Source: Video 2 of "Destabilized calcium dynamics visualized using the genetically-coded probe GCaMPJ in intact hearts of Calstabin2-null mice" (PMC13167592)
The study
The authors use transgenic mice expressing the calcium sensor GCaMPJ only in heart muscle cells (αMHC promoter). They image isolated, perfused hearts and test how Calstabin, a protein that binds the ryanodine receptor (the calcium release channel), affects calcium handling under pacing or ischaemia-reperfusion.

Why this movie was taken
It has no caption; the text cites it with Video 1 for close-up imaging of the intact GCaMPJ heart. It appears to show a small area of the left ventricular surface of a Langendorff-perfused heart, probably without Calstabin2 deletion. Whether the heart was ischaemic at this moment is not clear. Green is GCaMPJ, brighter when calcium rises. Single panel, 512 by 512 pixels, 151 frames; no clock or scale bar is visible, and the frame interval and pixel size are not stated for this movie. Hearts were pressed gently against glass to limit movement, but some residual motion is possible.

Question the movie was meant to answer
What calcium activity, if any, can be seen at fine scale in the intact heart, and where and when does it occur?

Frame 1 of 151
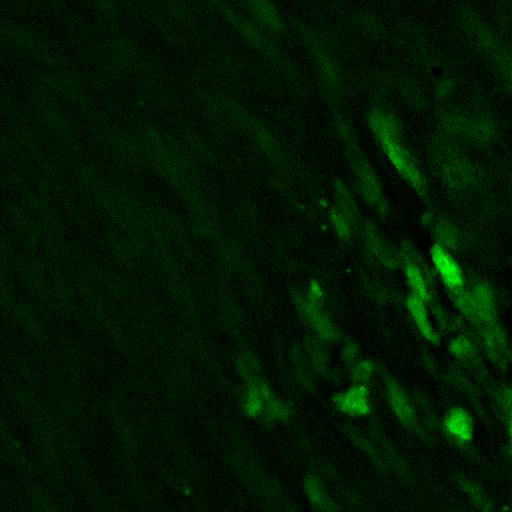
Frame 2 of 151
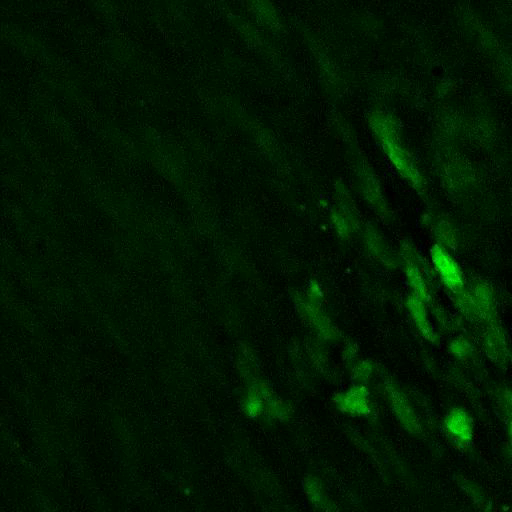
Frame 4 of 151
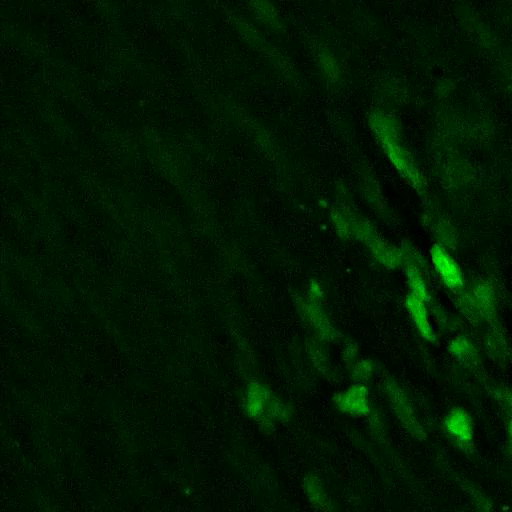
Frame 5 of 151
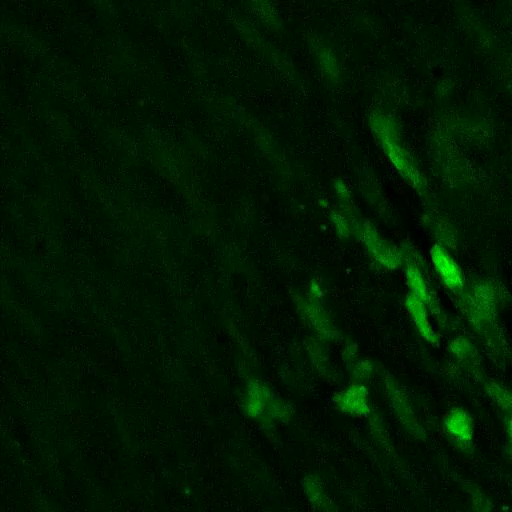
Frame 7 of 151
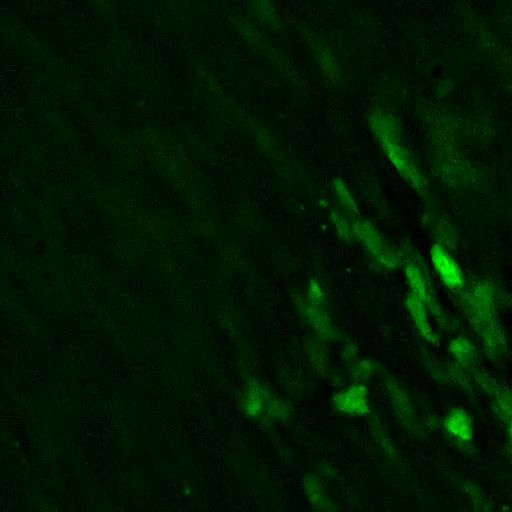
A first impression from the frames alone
Two myocytes oscillate one-to-one for the whole movie, with a nearly fixed leader. The kymograph shows the two cells flaring cycle by cycle in a staggered pattern. My notes count about 26 cycles, with the lower cell peaking first in 25, usually by one frame. Most other cells here keep separate rhythms, so a stable leader and follower is unusual. Calcium crossing the junction, or a subthreshold depolarisation passed through it, could explain the pairing. A shared external drive is less likely because adjacent cells do not follow it.

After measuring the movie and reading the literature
Paired flashes are one repeating two-way calcium wave
Two bright segments in a mouse heart flash in step because, in each of 26 cycles, one calcium wave starts in or near the lower segment and spreads both ways; whether the segments are one muscle cell or two cannot be settled from this movie.

The two slender segments beside the brightest cell do flash together. Each gives 26 peaks in 151 frames, 5.7 frames apart on average, and their correlation (0.73) exceeds every time-shifted control (at most 0.49). By upstroke the lower segment is earlier in 26 of 26 cycles, by about a frame. By peak it is earlier in 17 and tied in 9, so the reader's 25 of 26 does not hold for peaks.

The signal along the cell axis changes what this means. The lower segment does not fire whole and then hand on. In 26 of 26 cycles both far ends rise after a point in between (24 of 26 by more than half a frame), and the cycle average shows one front spreading both ways through the notch. The starting point lies near the notch in 18 cycles, further down the lower segment in 7, and at the top in one outlier. The leader is the place where the wave starts.

Whether this is one cell or two is untested, because nothing marks the membrane, and the measurements conflict. For one cell: correlation over 10 pixels stays at 0.71 or more along the pair, but falls to 0.20 and 0.11 at the neighbours above and below and to 0.62 and 0.52 at two other borders. The pair has the size of other long active units. Crossing the notch takes as long as the same distance in the upper segment (p=0.70), and an added quarter-frame would have been detected. For two cells: crossing is 0.29 frame slower than travel in the lower segment (p=0.002), cycle amplitudes agree better within segments (0.50-0.73) than across (0.33-0.42), and correlation at the notch on one line dips below that inside six other cell lines. Brightness also dips there. I put one cell at about 50% and two at about 43%.

If there are two, a wave carried through the junction fits better than a voltage signal, because the upper segment is swept from the junction end. That mechanism is inferred; no voltage or junction-block test exists.

The paper does not report this pair in what I read. Its Figure 5E plots two-way 'ripple waves' from Video 3; I see them in that movie, but my count, 27 of 33, only matches the 95th percentile of shifted controls. Two-way waves confined to single myocytes and synchrony among neighbours are also known. What is left is one further example. A membrane stain with a fast line scan would decide it.

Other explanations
(1) Two coupled myocytes with the wave crossing the junction in each of 26 cycles, about 43%. For: the amplitude break, correlation dip and brightness notch just listed, and occasional crossing at other borders. Against: no pause relative to the upper segment, and the four other borders sampled are blocked or partial. (2) Subthreshold voltage linking two independent oscillators, about 5%. Against: the upper segment is swept progressively from the junction end. Not tested with a voltage dye. (3) Shared drive, pacing or motion, about 2%. Against: most neighbours have other periods, the seed maps light essentially only this unit, and shifted controls exclude chance.

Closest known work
Nearest: PMC13167592 (opened), 'ripple waves' from a focus in Figure 5E; same two-way repeating pattern, different movie, no pair or lag analysis. PMC9842683 (opened, passages): waves in perfused rat heart run uni- or bidirectionally with fixed patterns and do not extend to neighbours; same pattern, but saponin injury and fluo-4. PMC6062622 (opened, passages): waves synchronise across myocytes of rat trabeculae under isoproterenol and caffeine, with calcium diffusion through gap junctions suggested; many cells, no single locked pair in the passages read. PMC7758443 (opened, passages): model in which waves synchronise coupled cells. PMC4290493 (abstract opening only): differing transients in adjacent mouse myocytes. Left as new: only this example, 26 of 26 waves spanning a notched pair, with the cell border unproven.

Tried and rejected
Chance alignment: rejected by circular shifts. Flicker or whole-field motion: rejected, since seed maps light essentially only this unit. Saturation: none. A longer relay into the cells above and below: rejected, correlation 0.20 and 0.11. An added step of 0.25 frame or more at the notch relative to the upper segment: not seen, and the test would have detected it, but relative to the lower segment there is a 0.29-frame excess. A literal fixed leader: replaced by a starting zone near the notch in 18/26 cycles and further down in 7/26. My first-draft lean to one cell (65%) was reduced after the amplitude and correlation checks. A statistical repeat in Video 3 was not decisive.

